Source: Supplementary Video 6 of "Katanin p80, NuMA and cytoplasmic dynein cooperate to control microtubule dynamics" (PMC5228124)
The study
The authors examine how p80, the regulatory subunit of the microtubule-severing enzyme katanin, works with NuMA and the motor cytoplasmic dynein. They also test p80 mutations found in patients with microlissencephaly, a severe brain malformation.

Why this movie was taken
It is one of a set of cell-free gliding assays comparing dynein alone, dynein with normal p80, and dynein with each of four patient mutant forms. Purified porcine brain dynein is adsorbed to the glass of a flow chamber; taxol-stabilised microtubules, labelled with the fluorescent dye TMR (white), are introduced with 1 mM ATP. In this type of assay, active surface-bound dynein transports microtubules across the glass. Here recombinant p80 carrying the C-terminal point mutation p.L540R (0.4 µM) is added. Single panel, inverted fluorescence microscope, 100x objective, 37 °C. Scale bar 10 µm. The frame interval and total duration are not stated, and neither is whether the recording includes any time before the addition.

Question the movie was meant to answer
How do microtubules on dynein-coated glass behave in the presence of p80 p.L540R?

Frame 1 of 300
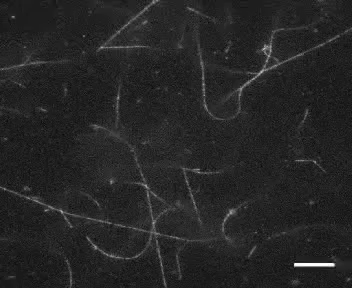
Each filament here is a taxol-stabilised microtubule, held near the glass by purified brain dynein. Dynein uses ATP to step toward a microtubule's minus end; with the motor fixed to the surface, the filament slides instead, plus end leading. Taxol suppresses growth and shrinkage, so displacement should mainly report motor activity. Added p80 is katanin's regulatory subunit; severing activity resides in the p60 ATPase, which is not listed among the components, so the assay asks whether p80 changes dynein-driven transport, and what the patient substitution L540R in its C-terminal region does to that effect. In other work that region is the part that binds p60 (PMC5668312).

In this frame, the microtubules are already on the surface, from fragments a few micrometres long to filaments of tens of micrometres, with no common orientation. Several are sharply focused along part of their length but fade toward an end, which probably lies off the glass, so attachment seems incomplete. Microtubules are stiff, with millimetre-scale persistence lengths in other work (PMC4790857), so the hairpin, about 9 µm across, suggests a filament held at separate points and bent by force. Dynein pushing against a stuck segment could do this, but so could flow during loading. One arm of the hairpin runs alongside the long diagonal microtubule for about 7 µm, then appears to turn away from it as an upright arm. A single frame cannot show whether dynein is moving any of them.

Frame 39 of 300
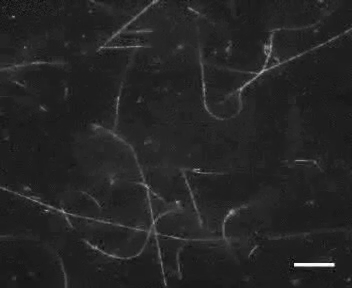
The microtubules are being held rather than transported: over this interval almost every filament, including the long ones and their crossings, keeps its place, and none slides clearly along its own axis. What moves is mostly the loosely attached parts. The faint far stretch of the longest lower filament goes from bowed to nearly straight, and the free lower end of a small hook swings outward, as thermal bending would do to lengths not bound to the glass. One short microtubule blurs and is lost, probably released into solution, while another comes into focus beside the sharp V near the top, probably landing from above. Binding and release therefore continue at some sites.

The unchanged hairpin gives no sign of dynein actively pushing it now, so it is more likely a bend trapped earlier. In the companion recordings, dynein alone keeps shifting and re-curving its microtubules, whereas with normal p80 they stay put. The mutant p80 therefore seems to hold filaments without productive stepping, as the normal protein does, although inactive dynein or nonspecific sticking in this one chamber would look similar.

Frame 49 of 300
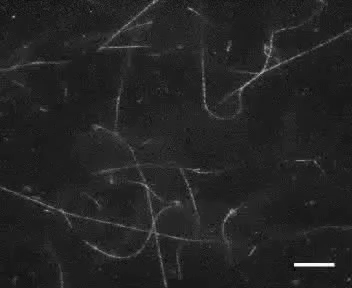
Attached segments stay pinned while loosely held lengths keep fluctuating, so there is still no clear dynein-driven gliding. The hairpin and the main crossings hold their positions, whereas the far stretch of the longest lower filament, nearly straight before, is bowed again and partly out of focus. That reversal fits thermal bending better than steady motor pulling. The short microtubule beside the upper V has tilted, so its apparent landing was not firm attachment along its length.

Near the centre, a stretch of about 20 µm becomes visible, in line with the short horizontal microtubule and crossing the long vertical one. It probably dipped into the focal plane from above, since a faint haze was already there; sliding in lengthwise would have displaced the short segment, which did not move. Several changes appear together after near-identical frames, probably a compression refresh, so their abruptness says nothing about motor speed. Patchy tethering without transport remains the best reading.

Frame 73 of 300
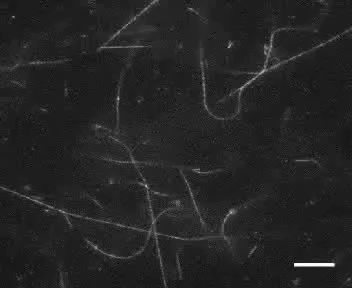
The microtubules are still held at discrete points, and their unattached lengths pivot about those anchors rather than being carried forward. The clearest case is the roughly 20 µm stretch near the centre: its far end swings progressively through about 3 µm, while the end beside the short horizontal microtubule stays in place. The small filament crossing the long vertical one likewise swings its free end while its crossing point holds, and the free arm at the upper right changes from bowed to nearly straight.

Pivoting about one point is familiar from other gliding assays when one or a few motors hold a filament. Active dynein should also feed the filament through that point, lengthening one side as the other shortens, and no such threading is clear here. Thermal motion, perhaps with slight flow, is therefore enough.

The tilted microtubule at the upper V has blurred away, so it was probably only loosely held. The hairpin remains pinned.

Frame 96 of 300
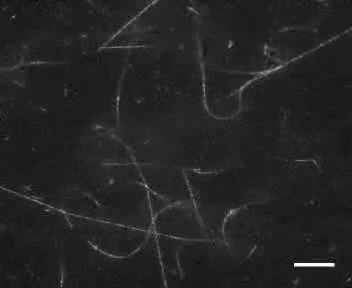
The surface contacts at the upper right are giving way and rearranging, still without clear gliding. The arm that rose from the hairpin's crossing with the long diagonal microtubule fades along its upright stretch, while its far horizontal part persists faintly. Over the same interval the diagonal becomes curved near the crossing, and the overlap looks thicker and shifted a few micrometres along it. The arm probably lost an anchor, and part of it either lifted off the glass or came to lie against the diagonal. Relaxing bending strain or thermal motion could do this; a dynein bridging the two filaments is possible but not shown. Loss of contact explains the fading more simply than severing, since no p60 is listed.

The diagonal's free tip also swings upward and blurs, so its apparent shortening is not evidence of sliding. The hairpin's base stays put, as do most other anchored stretches. The earlier view that the main crossings were stably held therefore needs loosening: this one can shift.

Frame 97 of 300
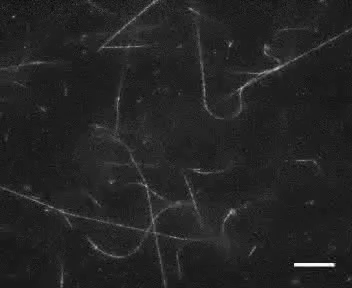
The microtubules stay tethered, and over this single frame their loose lengths shift without any filament clearly advancing along its axis. Several changes appear together, as at an image refresh, so their abruptness is not a motor speed.

At the upper right, the fallen arm's upright stretch is gone and a short hook stands clear, joined to the diagonal. The hook is not the arm's remnant: a small arch with its foot at this same place lay beside the arm from the first frame. The diagonal is brighter for about 11 µm beyond its meeting with the hairpin, against about 7 µm before the collapse, so the lower part of the arm has most likely come to lie along the diagonal, while its faint far stretch stays partly off the glass. A motor or crosslinker could hold the pair together, but nothing here identifies one.

The hairpin shows a narrow gap in its base, but both sides keep their curvature. A cut through such a strained bend should let unanchored ends spring straighter, so local defocus or compression is likelier than breakage, though anchors close to the gap could hide recoil. Elsewhere, free ends near the centre and lower right swing or blur while their anchored parts hold, consistent with thermal motion rather than dynein-driven transport.

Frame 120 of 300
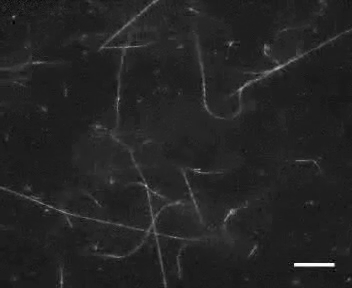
One microtubule loses a surface contact and relaxes, again without gliding. The lower end of the S-shaped filament had curled upward past a bright spot; from about frame 104 the curl opens and the end lies nearly flat, several micrometres from where its tip had been. The spot stays in place, so it is probably a separate particle or anchoring site, though a small fragment left behind is possible. The filament's crossing and opposite end barely shift, so this looks like stored bending strain released when an attachment failed, rather than dynein feeding the filament along.

At the upper right, the fallen arm settles further along the diagonal: between about frames 112 and 116 the brighter, doubled stretch lengthens to about 17 µm from the hairpin. The two filaments are probably zipping together sideways as the loose arm relaxes; dynein or p80 bridging them is possible but not shown.

Elsewhere, contact with the glass is redistributed. The upper stretch of the long vertical microtubule sharpens up to the V, probably settling toward the surface, while the top of the hairpin's long arm and the central horizontal stretch fade, probably lifting away. The hairpin's base is continuous again, so the earlier gap was not a break. Tethering still dominates, with no visible transport.

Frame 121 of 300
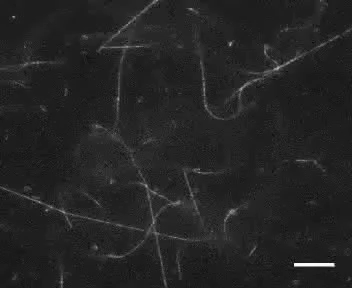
The microtubules remain tethered, and across this single frame only their poorly held lengths shift. Many changes coincide, as at an image refresh, so they probably accumulated over earlier frames.

At the upper right, the filament pair between the hairpin and the hook bows more strongly and its two strands begin to separate, while the diagonal's tip blurs downward; the hairpin's base holds. Bending between fixed contacts fits relaxing strain or thermal motion better than dynein transport. The hook's foot, steady until about frame 118, now lies some 0.7 µm closer to the hairpin, a first small lengthwise shift along the diagonal.

A short, faint branch splays from the diagonal about 17 µm from where the hairpin joins, at the outer end of the doubled stretch. That is where the fallen arm would leave the diagonal, so it supports two filaments lying side by side up to this point. Crosslinking by dynein or p80 is conceivable but untested here.

Near the centre, the short crossing filament now appears to reach the S-shaped microtubule's upper end, probably by settling into focus rather than gliding there.

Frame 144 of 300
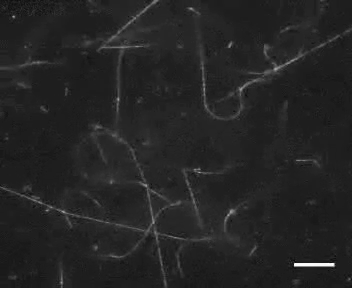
Microtubules are still held near the glass, but two now show slow lengthwise creep. The short crossing filament's brighter marks move together toward the bright spot by about 0.3 µm, and its right end draws back from the S-shaped microtubule while its faint left side reaches the spot. Marks on the long vertical filament it crosses stay put, so this is neither drift nor only tilting. Weak or occasional dynein stepping would move a filament this way; so would slow relaxation of strain. At the upper right, the hook's foot likewise creeps about 0.6 µm along the diagonal toward the hairpin, as if the fallen arm were being drawn along the filament beside it.

Elsewhere, contacts are exchanged. Near the curved upper end of the long vertical microtubule, a segment about 7 µm long emerges gradually as a faint smear and is distinct by the end of the interval. Dim, out-of-focus haze was already there, so it probably settled from solution or is part of a loosely held filament dipping toward the surface. A second, still blurred filament appears on the right, suggesting continued exchange with the solution above.

The hairpin, V and main crossings hold, so the motion is far from the sustained gliding of dynein alone.

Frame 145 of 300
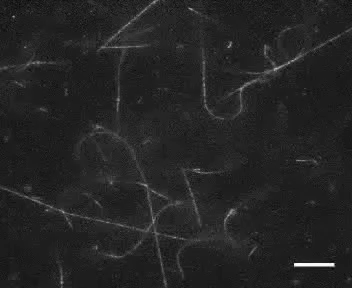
The microtubules remain tethered, while their free ends bend over lengths of several micrometres. The long vertical microtubule's upper end now resolves as an arch that turns back down toward the glass. Haze already marked part of this path, so the end probably came closer to focus rather than gliding there, and the abrupt change probably reflects an image refresh. The 7 µm segment beneath it has faded. It was therefore not firmly captured as I suggested at frame 144, and may have been an earlier position of this same loose end.

The S-shaped filament's lower end again curls up to the bright spot. That weakens my frame 120 reading of a one-way release of strain: a free end bending back and forth, perhaps with brief rebinding, fits better.

The short filament near the far end of the long lower microtubule now shows a bent continuation, so its visible length had depended on focus. The hairpin's base and main crossings hold, with no clear dynein-driven transport.

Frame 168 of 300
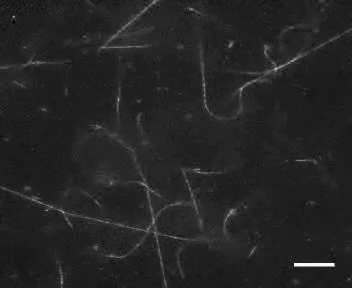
The microtubules are still tethered at fixed points, with new lengths nearing the glass while others drift off it. Just above the long vertical microtubule's curve, a slightly bent segment about 7 µm long sharpens gradually in place from a faint smear, so it probably settled from solution or is part of a filament dipping into focus. The arch's down-turned end fades over the same period, as does the stretch below the V, consistent with lifting away.

The short crossing filament comes closest to being transported. Its brighter marks continue toward the bright spot, about 0.6 µm in all since near frame 110, and its right end keeps receding, while neighbouring filaments' marks do not move. A few working dyneins dragging it against tethers, or strain leaking away, could produce such a slow creep. The S-shaped filament's upper end now reaches the slanted microtubule while its lower curl fades, but marks along its upper part hold still, so refocusing of a loose end is likelier than threading there.

At the upper right, the hook's foot has stopped creeping, the diagonal's free tip fades, and the hairpin junction stays pinned. No fast gliding appears.

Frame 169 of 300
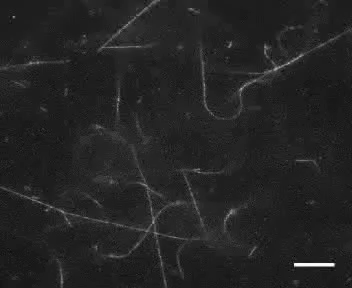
The microtubules remain tethered, and this single-frame step again looks like an image refresh showing loose lengths that had shifted over earlier frames. The S-shaped filament's upper end now stops short of the slanted microtubule, while its crossing holds and its lower end does not lengthen to match. That weakens the case for dynein threading it at frame 168 and favours an end that bends or tilts in and out of focus.

The segment above the long vertical microtubule's curve has tilted and dimmed, so it had not settled firmly, as I had thought likely. The vertical filament's own upper stretch also fades, probably lifting off the glass. The short crossing filament's faint left side retreats from the bright spot, with little change on its right; that faint tip depends on focus, so it neither adds to nor cancels the slow creep of the filament's brighter marks.

At the upper right, the faint arm curls back toward the diagonal while the hairpin's base stays pinned. Reversible, patchy contact still describes nearly every filament.

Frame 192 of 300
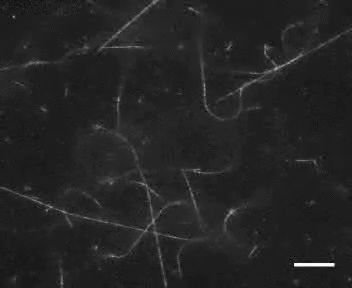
The microtubules still pivot and bend around fixed contacts rather than glide freely, and the clearest case is the diagonal filament at the upper right. Its loose end straightens and sharpens gradually, until about 7 µm reaches past the hairpin's arm into the loop. Haze already lay along the start of this path, and the hook junction and hairpin base do not advance with it. The end therefore probably swung back toward the glass, relaxing its bend, rather than being fed forward by dynein. It crosses the hairpin's arm visibly, so the two are separate filaments overlapping here. On the other side of that arm, a faint branch about 4 µm long comes into focus, probably another loose length dipping toward the glass.

The short crossing filament keeps creeping: its marks have moved nearly 0.9 µm since about frame 110, and its right end now falls well short of the S-shaped microtubule.

Near the centre, the 20 µm stretch partly reappears from the bright spot toward the short horizontal microtubule, consistent with one loosely held filament dipping repeatedly into focus. The far left filament likewise gains a faint length toward the V. Meanwhile the segment above the vertical microtubule's curve fades to a remnant, probably lifting away or leaving, while the curve itself sharpens.

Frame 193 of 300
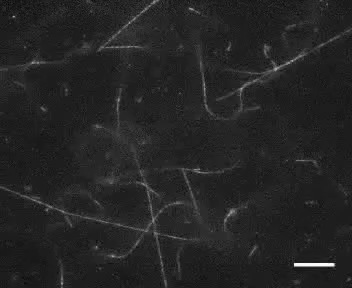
The microtubules remain tethered, and this step, again an image refresh, shows loose lengths leaving focus without any filament jumping along its axis. The long vertical microtubule's curved upper stretch, which had sharpened by frame 192, now fades into haze, while its straight lower part and crossings hold. That length probably lifted off the glass, so the sharpening did not mark a lasting attachment. Breakage is unlikely, since nothing recoils and the haze persists along its path.

The small hook beside the end of the long lower microtubule likewise loses its upper bend while its upright part stays, and the stretch joining the central bright spot to the vertical microtubule dims.

At the upper right, the diagonal's tip still lies inside the hairpin loop and extends no further, which supports a swing into focus over continued dynein feeding. The hairpin's base looks slightly flatter, but its arms hold. Patchy tethering still fits, apart from the short crossing filament's slow creep.

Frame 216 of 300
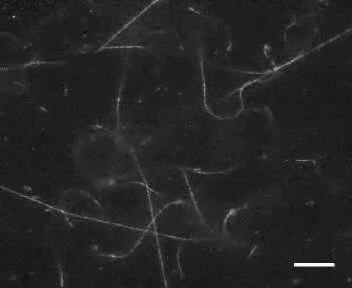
The microtubules remain anchored at scattered contacts, and most loose ends keep bending into and out of focus without sustained transport. At the upper right, the diagonal's tip, which had reached into the hairpin loop, fades and appears shorter while the hook junction and hairpin arms hold. This reversal supports a loose end swinging near the glass, as I read it at frame 192, over dynein feeding the filament forward.

The exception is the short crossing filament. Its marks advance about another 0.5 µm toward the bright spot, making a little over 1 µm since about frame 110, as its right end retreats by a similar amount. Motion this steady and one-directional is not thermal wobble; dynein pulling weakly against tethers or slow strain release could drive it.

Beside the hairpin's base, the short branch fluctuates in visibility, then late in the interval shows a continuation that curves downward, to about 8 µm in all. The base does not move with it, so a flexible free length probably dipped into focus. The slanted central microtubule likewise gains a faint, bent lower end while its upper end stays put, and the S-shaped filament's lower end lies flatter again, fitting repeated bending.

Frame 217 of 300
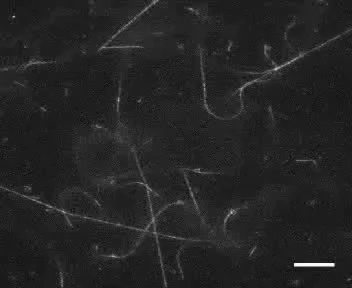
The microtubules stay anchored while their loose lengths change position, and this step is again probably an image refresh revealing motion built up over earlier frames. Beside the hairpin's base, the curved link has gone, leaving a nearly straight segment about 5 µm long that stands clear of it, while the base keeps its shape. My frame 216 reading of this as a branch is therefore doubtful: it is more likely a separate, loosely held microtubule that drifted or tilted near the hairpin. A severed branch is less likely, as no p60 is listed and the link was already faint.

Near the centre, the right arm of the short horizontal microtubule relaxes from upturned to straight while its bright anchored part holds. The far stretch of the longest lower filament sharpens along a path already hazy, and its crossings do not move. Both fit thermal bending of unbound ends, with no visible dynein-driven gliding.

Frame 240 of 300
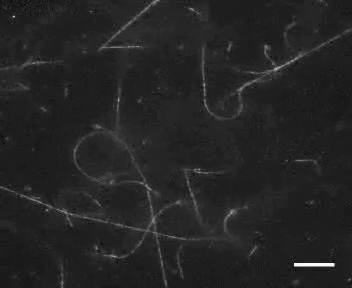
The long vertical microtubule is probably thrown into a nearly closed loop, about 13 µm across, whose raised part settles toward the glass in this interval. The loop's outer curve emerges gradually where a faint ring of haze already lay. By the end it can be traced from the vertical filament's curve round to the bright spot and into the short crossing filament, so that filament, the earlier arch and the transient segments I treated as separate were probably parts of this loop. The straight stretch below the V meets the loop's top and may be another microtubule.

Thermal motion can lift or lower such a loop but could hardly bend a stiff microtubule this tightly; anchors, perhaps at the bright spot and crossing, must hold it. In other gliding assays, motors pushing a filament against a pinned point curl it into spirals (PMC12056559), but loading flow could bend it too. The loop does not visibly tighten or circulate, so dynein is not clearly driving it now.

Beside the hairpin, the bent link to the loose segment reappears near frame 230, in much the shape it had at frame 216, and then fades. It is therefore probably one free length tethered near the hairpin and passing through focus, not a microtubule that left.

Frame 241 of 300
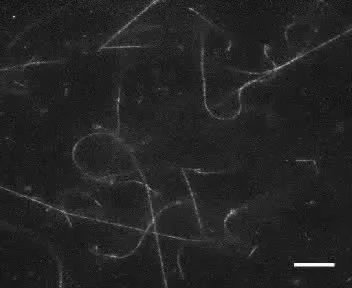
The loop stays anchored while its raised parts shift, so dynein is still not visibly driving it round. Its lower left side, toward the bright spot, blurs, and its upper right shoulder dims, while the outer curve keeps nearly the same width and the crossing with the vertical microtubule holds. A motor-fed loop should tighten, widen or circulate; fading on opposite sides fits a springy, partly lifted filament rocking near the glass. Its sharpening by frame 240 was therefore not firm settling all round. The straight stretch below the V still meets the loop's top, but whether the two are one filament remains unclear.

Elsewhere, the slanted central microtubule's lower end straightens and sharpens while its upper corner moves only slightly, and the small filament above the hairpin's long arm gains a faint continuation, both probably loose lengths dipping into focus. These changes again coincide with an image refresh, so they give no speed. Tethering without sustained transport continues.

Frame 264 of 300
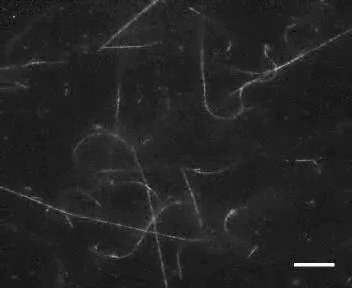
The supposed loop opens into an arch, probably because a loose end swings off the glass. Its left side fades downward while its right shoulder sharpens into the long vertical microtubule, and the remaining curve keeps its width and place, so dynein is not visibly feeding it round. A curved stretch appears above the bright spot, then straightens to about 10 µm, in line with the short horizontal microtubule near the centre. The short crossing filament still ends near that spot, so my frame 240 tracing of it into one closed loop now looks doubtful: overlapping loose filaments could have completed the ring. Its marks have now crept close to 2 µm toward the spot since the start, slowly enough that the change shows only over many intervals. The arch also runs smoothly past the stretch below the V, which is probably separate.

At the upper right, a strand splays from the diagonal near the hook, supporting filaments lying side by side, while the hairpin holds. The branch beside the hairpin's base comes back into focus about midway, again meeting the arm at the same place, as a free length tethered there would. The filament at the lower left fades away, probably lifting off or released. Tethering dominates throughout.

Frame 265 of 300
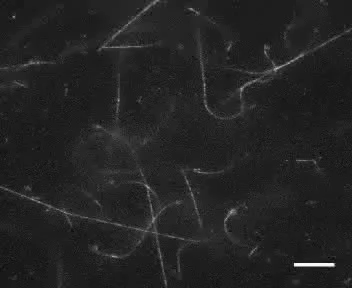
The arch at the top of the long vertical microtubule is no longer held near the glass: its left side disappears and its crest and right shoulder dissolve into haze, while the straight part below and its crossings stay fixed. The shoulder's sharpening at frame 264 was therefore not lasting attachment. A raised, flexible end swinging out of focus explains this better than dynein pulling the filament along, which should also displace the anchored part. A faint line now runs from the bright particle to the former crest, but whether it is the same filament or another is unclear. The changes again coincide with an image refresh, so they give no speed.

Other loose lengths approach the glass. The hook beside the end of the long lower microtubule regains its upper bend, confirming that this length had only left focus at frame 193, and the curved filament at the lower right gains a faint lower stretch while its bright top holds. The hairpin's base stays pinned, with no visible gliding.

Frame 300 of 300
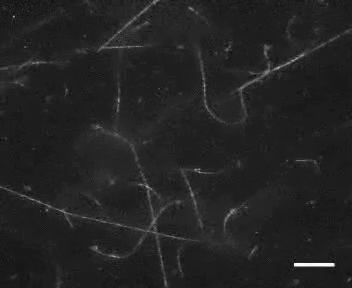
The hairpin, the most stable bend so far, finally gives way, so my description of its base as pinned no longer holds. From about frame 294 its right side bulges by about 1 µm and its base drops by about 1 µm while the left arm holds. The neighbouring bowed overlap straightens, and the hook's foot shifts about 1.5 µm along the diagonal toward the hairpin. The loop's contour grows from about 22 to 24.5 µm, more than straightening the bow alone would supply, so filament slid lengthwise along the diagonal and into the loop, in the same direction as the hook's earlier creep. It is the fastest lengthwise movement here; a failed contact releasing stored strain could cause it, and so could dynein pushing. The recording ends before persistence can be judged.

The long vertical microtubule's upper curve refocuses and runs to the bright particle, supporting one filament there and further weakening my loop interpretation. The lower stretch of the lower-right curved filament fades, probably lifting off.

Overall, dynein with p80 L540R holds microtubules without sustained gliding. The companion recordings give this meaning: dynein alone keeps moving its filaments and normal p80 stops them, so L540R has not abolished p80's braking effect, although a few filaments here still slip.

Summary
Surface-bound dynein should use ATP to push taxol-stabilised microtubules across the glass. With p80 L540R present, microtubules are instead held at scattered contacts while their loose lengths bend, pivot and pass in and out of focus. Times are frame numbers, because the frame interval is unknown.

From frame 1 to 300, the V, the long lower filament and the straight part of the long vertical one keep their places. The central stretch pivots about one end (49–73). At the upper right, the arm beyond the hairpin collapses at about 82–88 and comes to lie along the diagonal filament, the doubled stretch growing from about 7 to 17 µm by 116. The S-shaped filament's lower end uncurls from about 104 and partly curls back by 145. The vertical filament's curved top repeatedly fades and returns (192–300), so my closed-loop reading at 240 is doubtful.

Two movements are lengthwise. The short crossing filament creeps about 2 µm toward the bright spot, mostly after frame 110. The hook's foot moves about 1.4 µm toward the hairpin between 118 and 145, then about 1.5 µm more from 294 to 300, as roughly 2.5 µm of filament enters the hairpin.

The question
Answered, within one field. With p80 L540R, microtubules stay on the dynein-coated glass, partly attached and fluctuating, without sustained gliding. Frames 1, 97, 168, 217 and 300 show this best: anchored stretches return to the same places while free ends differ.

The companion movies supply the contrast. Over 240 frames, about 77% of filament positions persist here beyond chance overlap, against 31% with dynein alone and 97% with normal p80. S535L resembles normal p80 (94%), whereas with G33W filaments keep moving (10%). Normal p80 thus stops dynein-driven gliding, and L540R keeps that ability instead of losing it. The inhibition tolerates both C-terminal changes tested but not the N-terminal G33W, so the harm done by L540R in patients probably lies elsewhere, perhaps in binding p60, which in other work uses the C-terminal region (PMC5668312), or NuMA. The movie cannot show how p80 holds dynein back, nor whether the residual creep is motor-driven.

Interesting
First, the short crossing filament slips slowly and in one direction while marks on its neighbours stay still. I am confident that it moves, less so why: a few active dyneins working against tethers, or strain leaking away, would both fit. Polarity-marked microtubules, and a comparison of ATP with no nucleotide, would separate them; dynein should move the plus end first and only with ATP.

Second, attachment is patchier than with normal p80, where filaments are sharp and almost motionless. L540R might hold microtubules less firmly, but this field is dimmer and sparser, and the S535L field looks similar yet moves less. I have low confidence in a real difference. Replicate fields across a p80 dose series, at matched dynein and microtubule density, would test it.

Third, the fallen arm zips along the diagonal and later slides back along it into the hairpin. Dynein or p80 might form a mobile crosslink between the filaments; stored bending strain released by a failed contact could be enough. I am fairly confident of the sliding but not of its cause. Mixing two differently labelled microtubule populations with p80, dynein or both, with and without ATP, and recording from loading onward, would show whether a crosslink exists and what drives it.

